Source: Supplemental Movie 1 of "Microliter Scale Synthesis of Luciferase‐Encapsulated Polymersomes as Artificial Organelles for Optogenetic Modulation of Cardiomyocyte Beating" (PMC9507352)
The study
The authors make polymersomes (PSomes; hollow polymer vesicles, about 230 nm across) loaded with the luminescent enzyme Gaussia luciferase (GLuc), and test them as candidate artificial organelles in cardiomyocytes derived from human induced pluripotent stem cells (iPSC-CMs, WTC-11 line).

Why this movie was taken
It goes with flow cytometry time courses of how cells and particles interact. Live iPSC-CMs given GLuc-Cy5/PSomes are filmed by widefield microscopy. A single panel overlays brightfield (grey), nuclei stained with Hoechst 33342 (blue) and Cy5 on the encapsulated GLuc (magenta). The polymer itself is not stated to be labelled here, so magenta reports the enzyme cargo. The printed clock (hh:mm) runs from 00:00 to 24:00 over 361 frames, about 4 min per frame if evenly spaced. Scale bar 50 µm. Not stated for this movie: whether the cells carry the channelrhodopsin-2 transgene, and exactly when particles were added relative to 00:00.

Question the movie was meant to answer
Where is the Cy5 signal relative to the cells, and does its amount or distribution change over 24 h?

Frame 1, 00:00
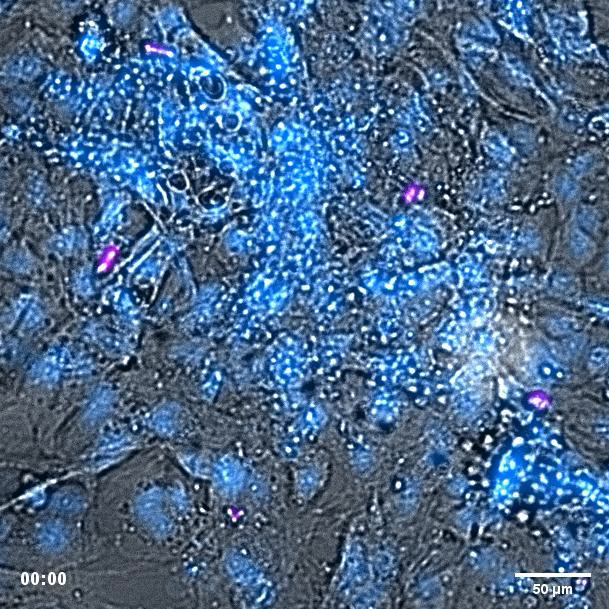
The system is a living sheet of human iPSC-derived cardiomyocytes, cells that normally couple electrically and contract together, meeting vesicles about 230 nm wide that carry Cy5-tagged luciferase. Such vesicles could stay in the medium, stick to the membrane, or enter by endocytosis, after which cargo usually travels through endosomes to lysosomes near the nucleus. To serve as artificial organelles, they must be taken up and their enzyme must survive. The movie asks how far that goes in a day, in cells that are not professional phagocytes.

At 00:00 the culture is uneven. Flat, spread cells with separate oval nuclei surround a thick granular mass, where Hoechst merges into a haze, probably from stacked nuclei out of focus, perhaps with some dying cells. A single frame cannot show beating.

GLuc-Cy5 is confined to a handful of compact patches, some beside nuclei, others by the mass or thin cell processes; most cells have none detectable. At roughly 8–18 µm, the larger patches far exceed one vesicle, so they are probably clusters, or cells or debris loaded with many. Widefield overlap cannot separate surface binding from uptake, and single dim vesicles may go unseen.

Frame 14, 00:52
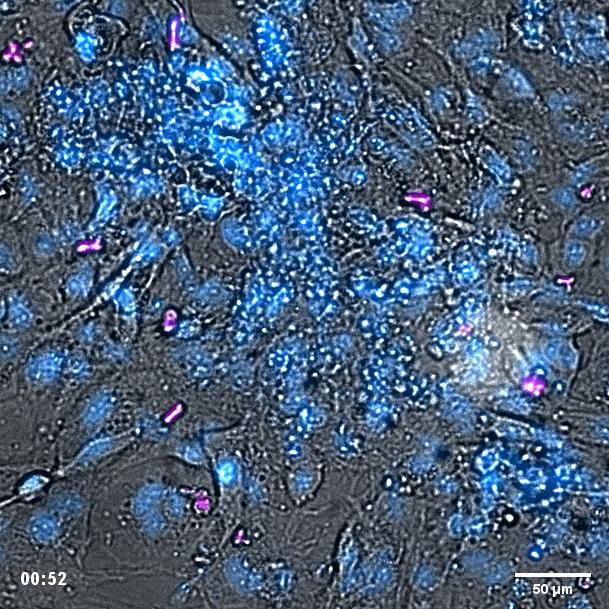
The GLuc-Cy5 patches all balloon at once and then sharpen, so the opening jump probably reflects where the focal plane lay more than new cargo reaching the cells. About five patches become roughly a dozen by 00:08. At 00:04 the patches already present swell and brighten about three- to nine-fold together with the newcomers, and by 00:16 all have shrunk back; the sheet itself also keeps sharpening over this hour. Clusters settling through the medium may contribute, but settling alone would not enlarge patches already lying on the cells. After 00:16 the number changes little, so there is no sign of progressive uptake.

Several patches are short rods or branched clumps that turn as units: one swings upright by 00:24, and another reverses its tilt by 00:52. This favours vesicle aggregates or labelled debris, loosely attached or moved by the cells beneath, over cargo spread through cytoplasm. Most cells still show no Cy5, and no perinuclear ring of puncta has formed, although sparse endocytosis could go undetected.

The cells themselves are remodelling. A slender cell at lower left gathers into a compact, bright body along its process, probably by retracting or rounding, and processes near the central mass draw into a tighter line.

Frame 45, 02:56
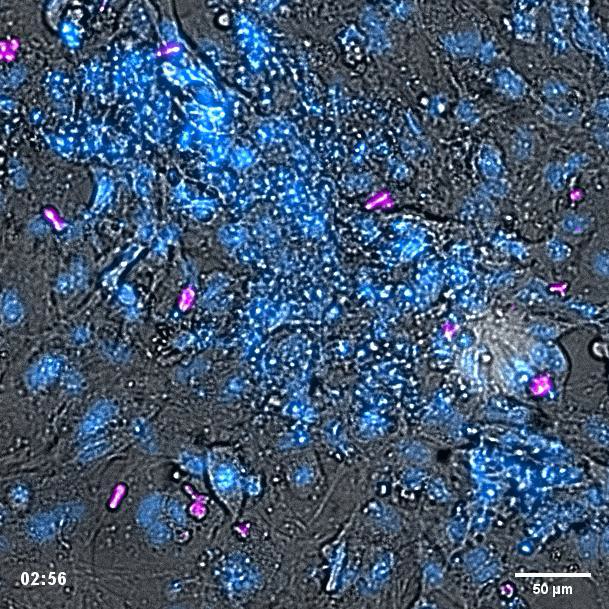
The cells move the existing GLuc-Cy5 load around, with no clear sign of new cargo reaching them. About a dozen patches persist, each still compact, with no visible spread into the cytoplasm. Most of them brighten together by about half between 01:40 and 02:56; a rise shared by separate patches fits a change of focus or display better than cargo loading into each. One rod travels roughly 65 µm from the loose cells below the mass, about half of that between 01:52 and 02:16 (over 1 µm/min). The rod left of the mass swings upright between 01:20 and 01:40 and shifts about 26 µm. Others move in different directions or barely move while nearby nuclei hold position, so stage drift or uniform flow cannot explain it. Probably they are dragged by crawling or contracting cells through actin-linked surface traction, although loose clusters rolling after jostling remain possible. Riding on a cell does not establish internalisation.

The sheet also pulls on itself: the long process left of the mass shortens, and a clear gap opens beside the pale dome. The compact bright body at lower left is gone by 01:36, having re-spread, moved or detached, so its rounding may have been transient.

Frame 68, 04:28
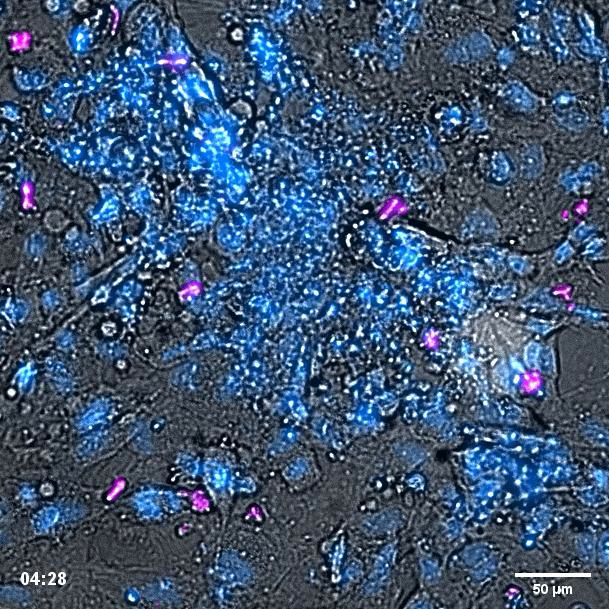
The cell sheet appears to be rearranging in bursts, and the GLuc-Cy5 patches move with it. From 02:56 to 03:28 almost nothing moves. By 03:44 the left rod has swung upright and shifted about 25 µm, the patch left of the mass has turned, and the cells around them have taken new shapes; later changes are small. Different patches move in different directions while lower-left nuclei shift little, so stage drift alone cannot explain it. A likely cause is built-up actomyosin tension released when an adhesion gives way, though a disturbance or pause in recording could also produce such a jump.

Long straight processes now stretch outward from the mass, so the shortening noted earlier did not last. Pale round bodies appear near them, perhaps blebs or rounded, detaching cells; a focus change may contribute. The gap by the dome has become angular, bordered by taut-looking cell edges.

About a dozen GLuc-Cy5 patches remain compact. Cells still show no perinuclear puncta, so internalisation remains unshown.

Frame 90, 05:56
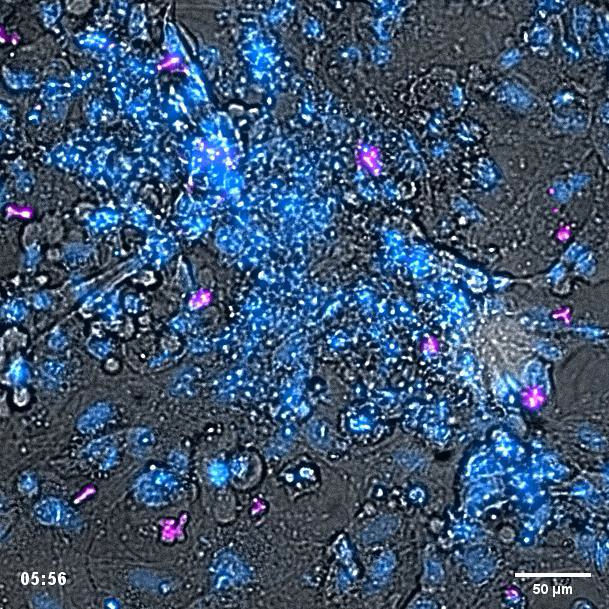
Cells at the margins of the mass are now rounding and blebbing, and the GLuc-Cy5 patches shift and join as the sheet rearranges. Below the mass, a clustered group abruptly balloons after 05:40 around a compact, bright Hoechst body, and pale round bodies also multiply among the cells to the left. Dying cells are the likeliest reading, though mitotic rounding could explain a single cell. The mass's right border behaves differently: it bulges at 04:56, then tapers by 05:12 into a process pointing at neighbouring nuclei, probably retraction followed by re-extension under tension.

The patch on that border jumps about 27 µm between 04:56 and 05:12, most of it within 8 minutes, then barely moves. Below the mass, a patch and its smaller neighbour become one branched clump by 05:28, supporting sticky aggregates.

Tiny Cy5 puncta change position near the right-hand patches, perhaps endosomes or loose fragments. Faint specks also emerge over the brightest Hoechst strand after about 05:12 and strengthen by 05:56 while the compact patches do not brighten, so a general brightening cannot explain them. They may be cargo held in or on these stacked cells, or cargo turning into focus; uptake remains unproven.

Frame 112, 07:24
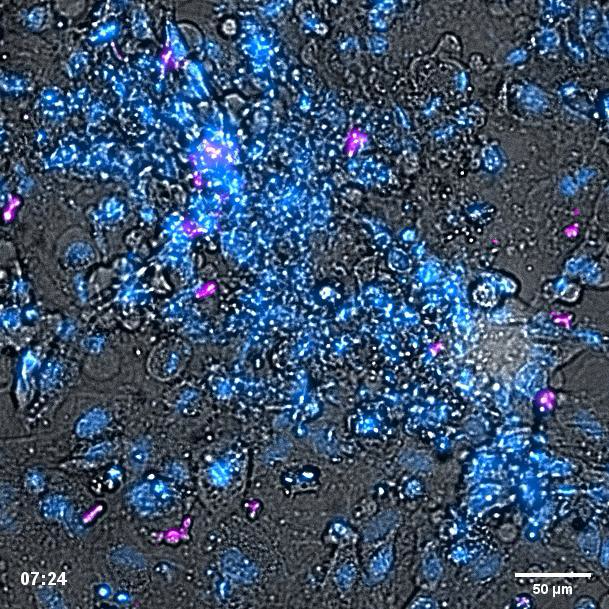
The thick cell strand at the left of the mass now shows much more GLuc-Cy5. A faint patch appears near its lower end at 06:24, is distinct by 06:40 and then holds, while specks along the upper strand become clearer. The jump coincides with a field-wide flicker: compact patches dim from 05:56 to about 06:20 and nearly all recover by 06:40, so a change of focus shaped its timing. Yet the compact patches return only to about their 05:56 brightness, whereas the strand ends about four times brighter. A local gain therefore remains. The strand may be taking up or gathering cargo, or its shifting cells may be turning buried clusters into view. Elsewhere the patches stay compact; the branched clump below the mass opens into a longer shape by 06:40, as a loosely linked aggregate could.

The cells keep losing and regaining adhesion. The long process left of the mass retracts, leaving open space, and the tapered right border rounds into a granular body by about 06:24. Below the mass, the ballooned group loses its blebs by 06:24, and an angular, spread cell surrounds the bright nucleus there by 07:24. My earlier reading of death there now looks too strong: transient blebbing with re-spreading fits better.

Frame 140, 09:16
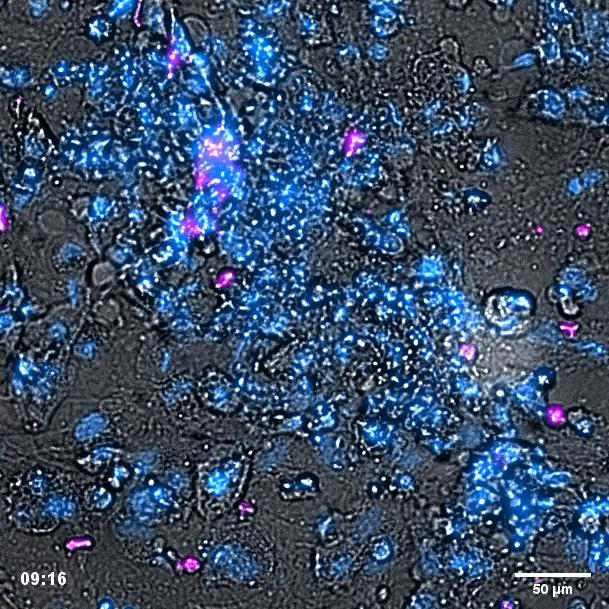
The thick strand left of the mass keeps gaining visible GLuc-Cy5: separate specks and patches at 07:24 gradually become a nearly continuous hazy band along it by 09:16. A gradual local gain while most flat cells stay blank fits cargo building up in or on these stacked cells. The strand also shifts little, which weakens my refocusing explanation without excluding it, and uptake is still not shown. A faint haze over the bright Hoechst cluster at lower right may be similar.

Farther left, the sheet tears between 08:20 and 08:40. Open space appears beside one arm of the mass, and cells there draw into a dark-edged, beaded process that is straighter by 09:16, probably tension breaking weak adhesions. The granular body on the right border rounds into a smooth-edged one by about 08:20, through detachment or early death.

The compact patches still behave as movable aggregates. The branched clump below the mass folds into one body by 08:40 and then shifts, while another patch steps about 20 µm toward the pale dome. The left rod slides partly out of view, so its loss is not clearance.

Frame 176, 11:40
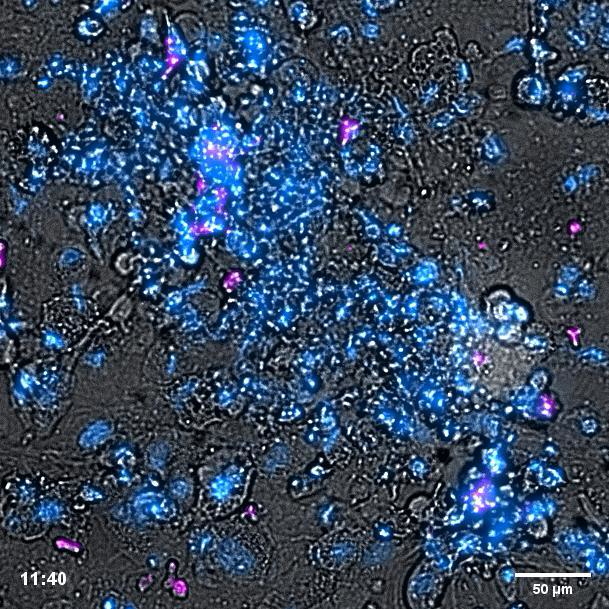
The cell cluster at lower right loses its grip and pulls inward, and GLuc-Cy5 becomes much more evident within it. Between 09:48 and 10:20 this broad cluster narrows by roughly a quarter, leaving open substrate beside it, and from about 10:36 to 10:52 its side facing the mass draws into the core. Its faint cargo haze gains specks in the first step, then brightens about five-fold between 10:28 and 10:52 into a distinct group of puncta that persists and strengthens a little more by 11:40. Compact patches elsewhere do not brighten then, so this is a local change. Contraction probably gathered cargo already held in or on these cells, and stacking them deeper or turning them into focus would also brighten a widefield signal, so new uptake is not required.

At upper right, flat cells round into dark-rimmed bodies along a thin process by about 10:12, another burst of lost adhesion. Actomyosin retraction or cell injury could cause both, as could a shared disturbance.

In the left strand, the near-continuous haze breaks into separate patches and specks by 11:40 and its signal falls by about a third, so the gain I described earlier did not continue. Cargo may have clustered, perhaps in endosomes, or moved out of focus.

A compact patch below the dome shifts against a nucleated cell by 09:40 and stays there, suggesting attachment. Most flat cells remain without detectable Cy5.

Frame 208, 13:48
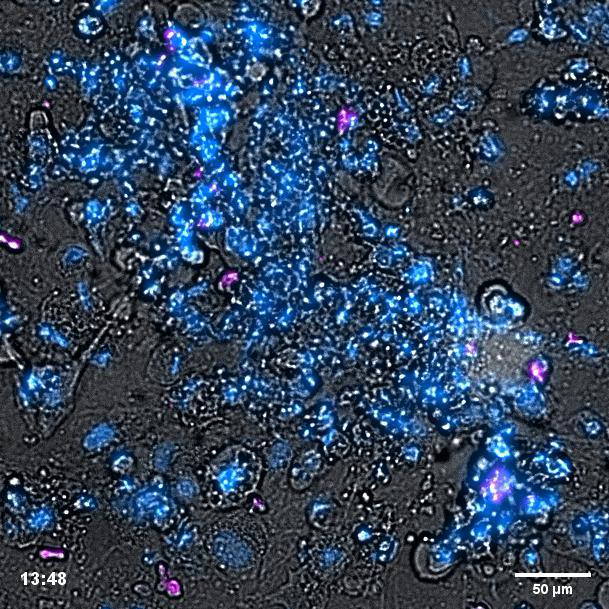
The left strand is being drawn out into a thinner column, and most of its visible GLuc-Cy5 goes with that change of shape. Its patches persist through 12:44, fade somewhat by 13:04, and only scattered specks remain once the strand has narrowed and bent by 13:28. A loss this closely tied to remodelling suggests cargo carried out of focus, spread or shed; enzyme degradation is less likely, and Cy5 would not report activity anyway.

The lower-right cluster keeps its puncta as it compacts and bares substrate by 12:24, leaving short fibrous remnants, probably retraction fibres. Cargo there is firmly held in or on the cells.

The patch below the dome slides about 20 µm around its nucleated neighbour by 12:44 while that cell stays nearby, so my inferred attachment was loose, probably at the surface. At upper right, separate rounded bodies draw into one elongated aggregate by 13:04, showing cell–cell cohesion. The left rod returns to view, confirming it was not cleared.

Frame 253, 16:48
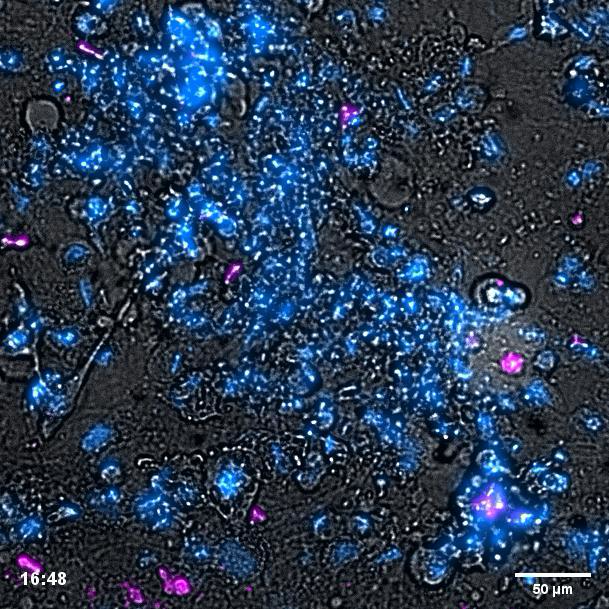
The left strand breaks contact along its length and draws up into a rounded clump, another cohesive retraction. Between 14:48 and 15:48 its upper half shortens and thickens while a gap opens below. Its remaining GLuc-Cy5 specks mostly disappear from view, which fits burial or shedding better than enzyme breakdown. The elongated aggregate at upper right also compacts by 14:48.

The patch beside the dome stays with its nucleated cell until 16:16, then within 8 minutes moves about 19 µm over the dome, leaving the cell behind without obvious Cy5. This strengthens the case for surface attachment over uptake. In the lower-right cluster, cargo instead tightens into a compact core by about 15:20 and stays there.

A rod now lies free at upper left by 15:48. It is not a new arrival: a dim streak edges away from the strand's flank from about 14:04, lies at the tip of a neighbouring arm from 14:36 to 15:40, then swings clear, so the retracting strand probably shed it. Along the lower edge, small fragments from about 15:40 become several clumps by 16:48. Established patches at lower left and far left brighten about three- to four-fold between 15:16 and 16:48, while two patches on the other side of the mass do not. A regional change in focus could therefore reveal clumps already there, although drifting or joining aggregates remain possible.

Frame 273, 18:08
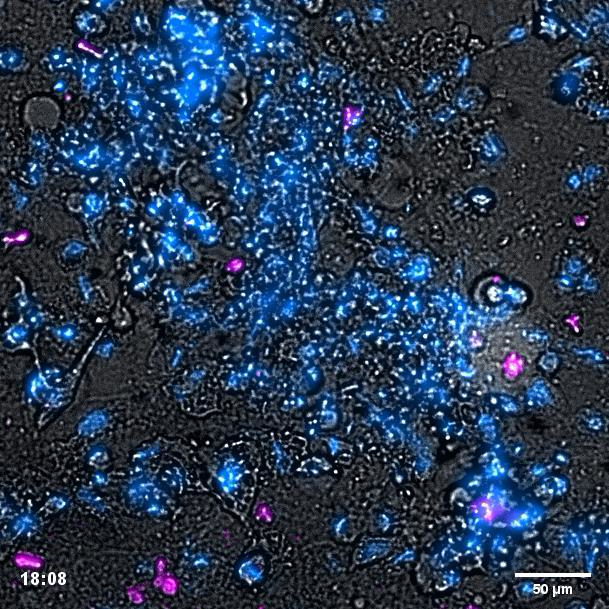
The retracting left strand now separates from the long process that runs to the lower-left cell. At 16:48 the process passes through beaded swellings to the clump; by 17:28 the swellings have rounded up and the link is broken, while the clump tightens further by 17:56. The lower part stays straight without recoiling, so it is probably still anchored near its tip or carried little tension through the link. Below the mass, a broad, hazy Hoechst body gives way to a compact, dark-rimmed cell by 17:28, probably one cell rounding, though focus or a replacement cell could explain it.

GLuc-Cy5 still shows no general gain. Most loose fragments at the lower edge leave view by 17:28, while the clumps remain, as drifting aggregates would. The three-armed patch at far right slides about 12 µm off its nucleated neighbour, another sign of loose surface contact. Cargo in the lower-right cluster persists but becomes hazier by 18:08 as the cells bunch, which fits deeper burial as readily as dispersal.

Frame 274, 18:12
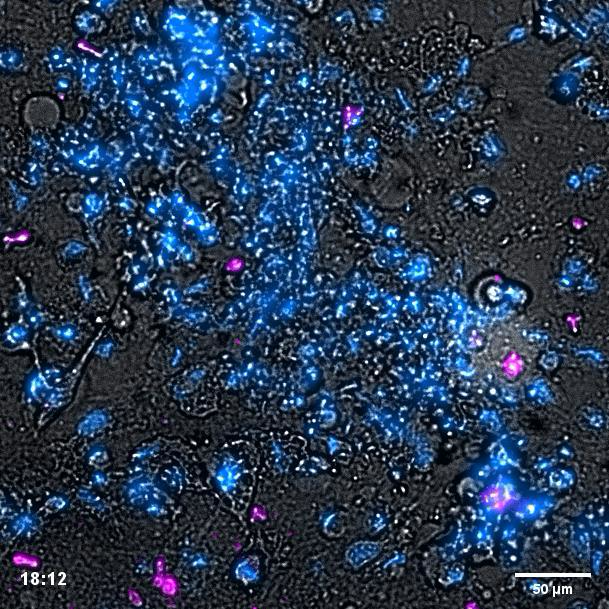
The lower-right cell cluster lurches as a unit, and its GLuc-Cy5 goes with it. In one 4-minute step, the cargo-bearing core shifts about 9 µm toward the dome, along with nuclei and a rounded cell beside it. Flat cells on its left side move about 6–7 µm in roughly the opposite direction while the dome's patch stays put, so stage drift cannot explain this. A tension-bearing contact between them probably gave way, letting each side recoil, although no break is visible. A contraction caught in a single frame is also possible, and later frames should show whether the cells spring back.

The core's hazy Cy5 flank shrinks and puncta stand out again. This weakens dispersal as the reason for the haze at 18:08 and favours changes in depth or cell packing. Cargo moving with the cells shows firm retention, but not internalisation. Elsewhere the patches only shift or turn slightly, with no clear gain.

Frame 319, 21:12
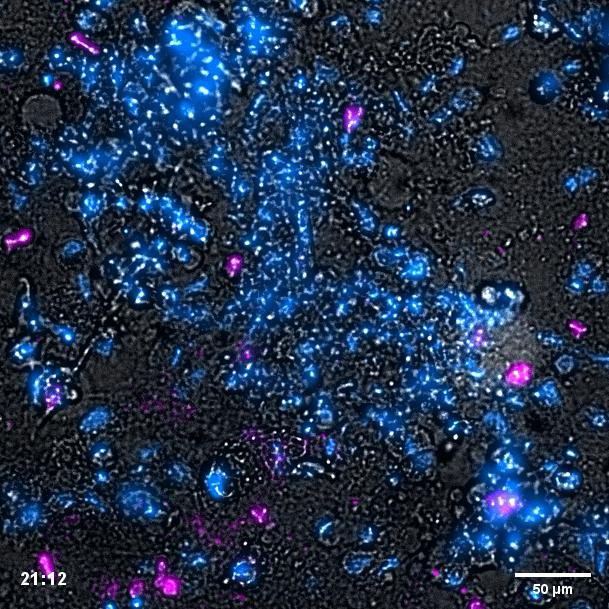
GLuc-Cy5 now appears in a new form, as faint, grainy clouds among the flat cells below and left of the mass, instead of only compact clumps. They are barely visible at 19:12, clear by 19:44, level off, and then keep changing shape and place. Thin migrating cells carrying many puncta could explain this, as could fine settling aggregates or shed fragments. Many compact patches far from the clouds also brighten over this interval, several about two-fold. Focus, display or added cargo could cause that shared rise; the clouds gain far more, so it does not explain them fully.

The anchored lower-left cell is a better uptake candidate. Its few specks become a grainy patch beside the nucleus by 20:12 and brighten further by 21:12, a steady gain from almost nothing at 18:12, as endosomal accumulation would predict. But its long process also shortens after 20:40, so gathering of surface cargo remains possible.

Below the mass, an angular cell retracts its processes by about 20:12 and rounds around a compact nucleus, through detachment, early death or mitosis. The left clump re-spreads slightly by 21:12. The lower-right core has not sprung back, favouring tension release over a brief contraction.

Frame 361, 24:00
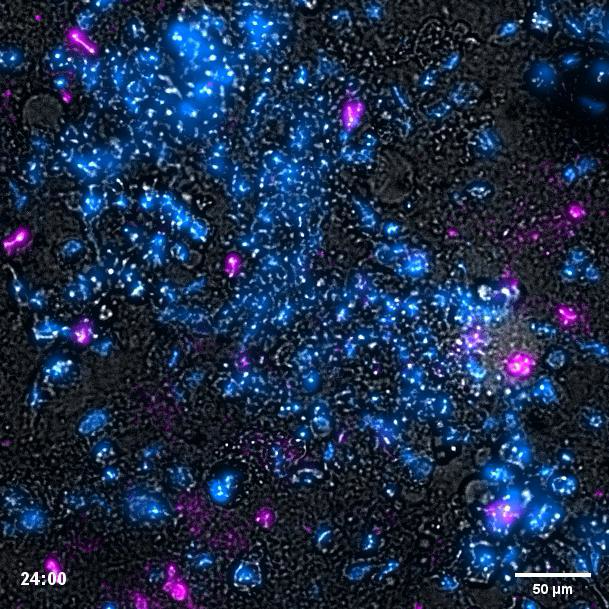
The best uptake candidate, the anchored lower-left cell, is drawn toward the mass together with its neighbours, and its GLuc-Cy5 runs ahead of the nucleus beside it. Puncta gather into a rounder, brighter body by 23:04. Between 23:44 and 24:00 this body moves about 40 µm up the line of the long process (roughly 2.5 µm/min), and the process collapses into beads. The nuclear body beside it follows about 17 µm the same way, leaving a small Hoechst-stained remnant, and another nuclear body moves about 25 µm to end beside the cargo. The anchor probably released, so stored tension pulled several linked cells along. Because cargo and nucleus separate, they may belong to different cells, although a stretched single cell could also part them; a loaded cell or fragment fits either way.

The grainy clouds keep changing shape without dispersing. The one below the mass is denser by 23:32, and another extends beside the far-right patch by 24:00. This favours motile thin cells loaded with puncta, possibly endosomes, although no clear nuclei lie within them.

The lower-right cluster loosens after 22:08, yet its cargo stays in the core. Several compact patches also keep brightening and widening. After 24 h, GLuc-Cy5 is more widespread but patchy, most cells show none, and internalisation remains plausible but unproven.

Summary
Cardiomyocytes can bind 230 nm vesicles at their surface or endocytose them. Here, the cells' own adhesion and tension largely set where the GLuc-Cy5 cargo went. About five compact patches became a dozen by 00:08, but old and new patches ballooned and shrank together, so focus probably dominated. Through 04:28 these turned and slid as the cells shifted, and two had merged by 05:28, behaving like sticky aggregates rather than cytoplasmic cargo. From about 05:00 the sheet blebbed, tore and retracted in bursts. The left strand gained Cy5 from about 05:12 to 08:12, beyond a field-wide flicker at 06:20–06:40, then lost most of it between 12:00 and 14:00 as it thinned; it later shed a rod and drew into a clump by 15:48. The lower-right cluster contracted between 09:48 and 10:52, its Cy5 rose about five-fold from 10:28 to 10:52, and that cargo stayed to the end. More clumps became visible by 16:48, and grainy clouds by 19:44. By 24:00 much substrate looks bare and isolated nuclei are modestly smaller and brighter than at 00:52, suggesting a stressed, possibly partly dying culture. Beating cannot be judged at 4-minute intervals.

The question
The movie answers partly. Cy5 lies in compact patches beside or over cells, in or on two thick cell groups, and late in faint grainy clouds; most cells show none. Its distribution clearly changes (compare 00:52, 11:40, 18:08 and 24:00). Visible signal does not rise steadily: after the opening spike it roughly doubles by 04:00, falls back by about 15:20, then climbs to about five times its 00:20–02:00 level by 24:00. This is brightness on the display, not a calibrated dose, and separate compact patches repeatedly brighten or dim together, so focus or display contributes. The strand, the lower-right cluster and the late clouds change more than that shared trend. Location inside cells is not shown, because widefield overlap cannot separate surface from interior. The patch leaving its cell by 16:24 argues for surface attachment; the retained lower-right cargo allows uptake. In the companion luminescence movie, particle-treated cells light up after substrate is added while untreated cells stay nearly dark, so active enzyme is present, but that does not place it inside cells either.

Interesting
First, the cells lose adhesion in bursts and many nuclei appear to shrink. This could mean Hoechst toxicity, phototoxicity from repeated excitation, particle toxicity or fragile cultures. In other cells, 1.8 µM Hoechst raised death after 36 h, and the authors could not exclude phototoxicity with higher-magnification objectives (PMC11468280); the dose here is not stated. I am fairly sure of the retraction, less of death and unsure of the cause. Particle-free, Hoechst-free and low-light controls with a death dye would separate these.

Second, the most persistent Cy5 associated with cells sits in the thick, contracting lower-right cluster, whose signal jumped as it gathered. Damaged or non-cardiomyocyte cells may take up or trap more cargo, or stacking may simply add signal. I have moderate confidence in the association and little in uptake. Confocal stacks with a membrane dye, surface-Cy5 quenching, a death dye and troponin staining would test it.

Third, the late grainy clouds change shape without dispersing and contain no clear nuclei, while isolated aggregates brighten too. The clouds could be endosomes in thin motile cells, shed cell fragments or fine aggregates; I am unsure which. LysoTracker, a membrane label, cell-free wells and faster confocal imaging would help, while labelling the polymer too would show whether cargo and vesicle remain together.

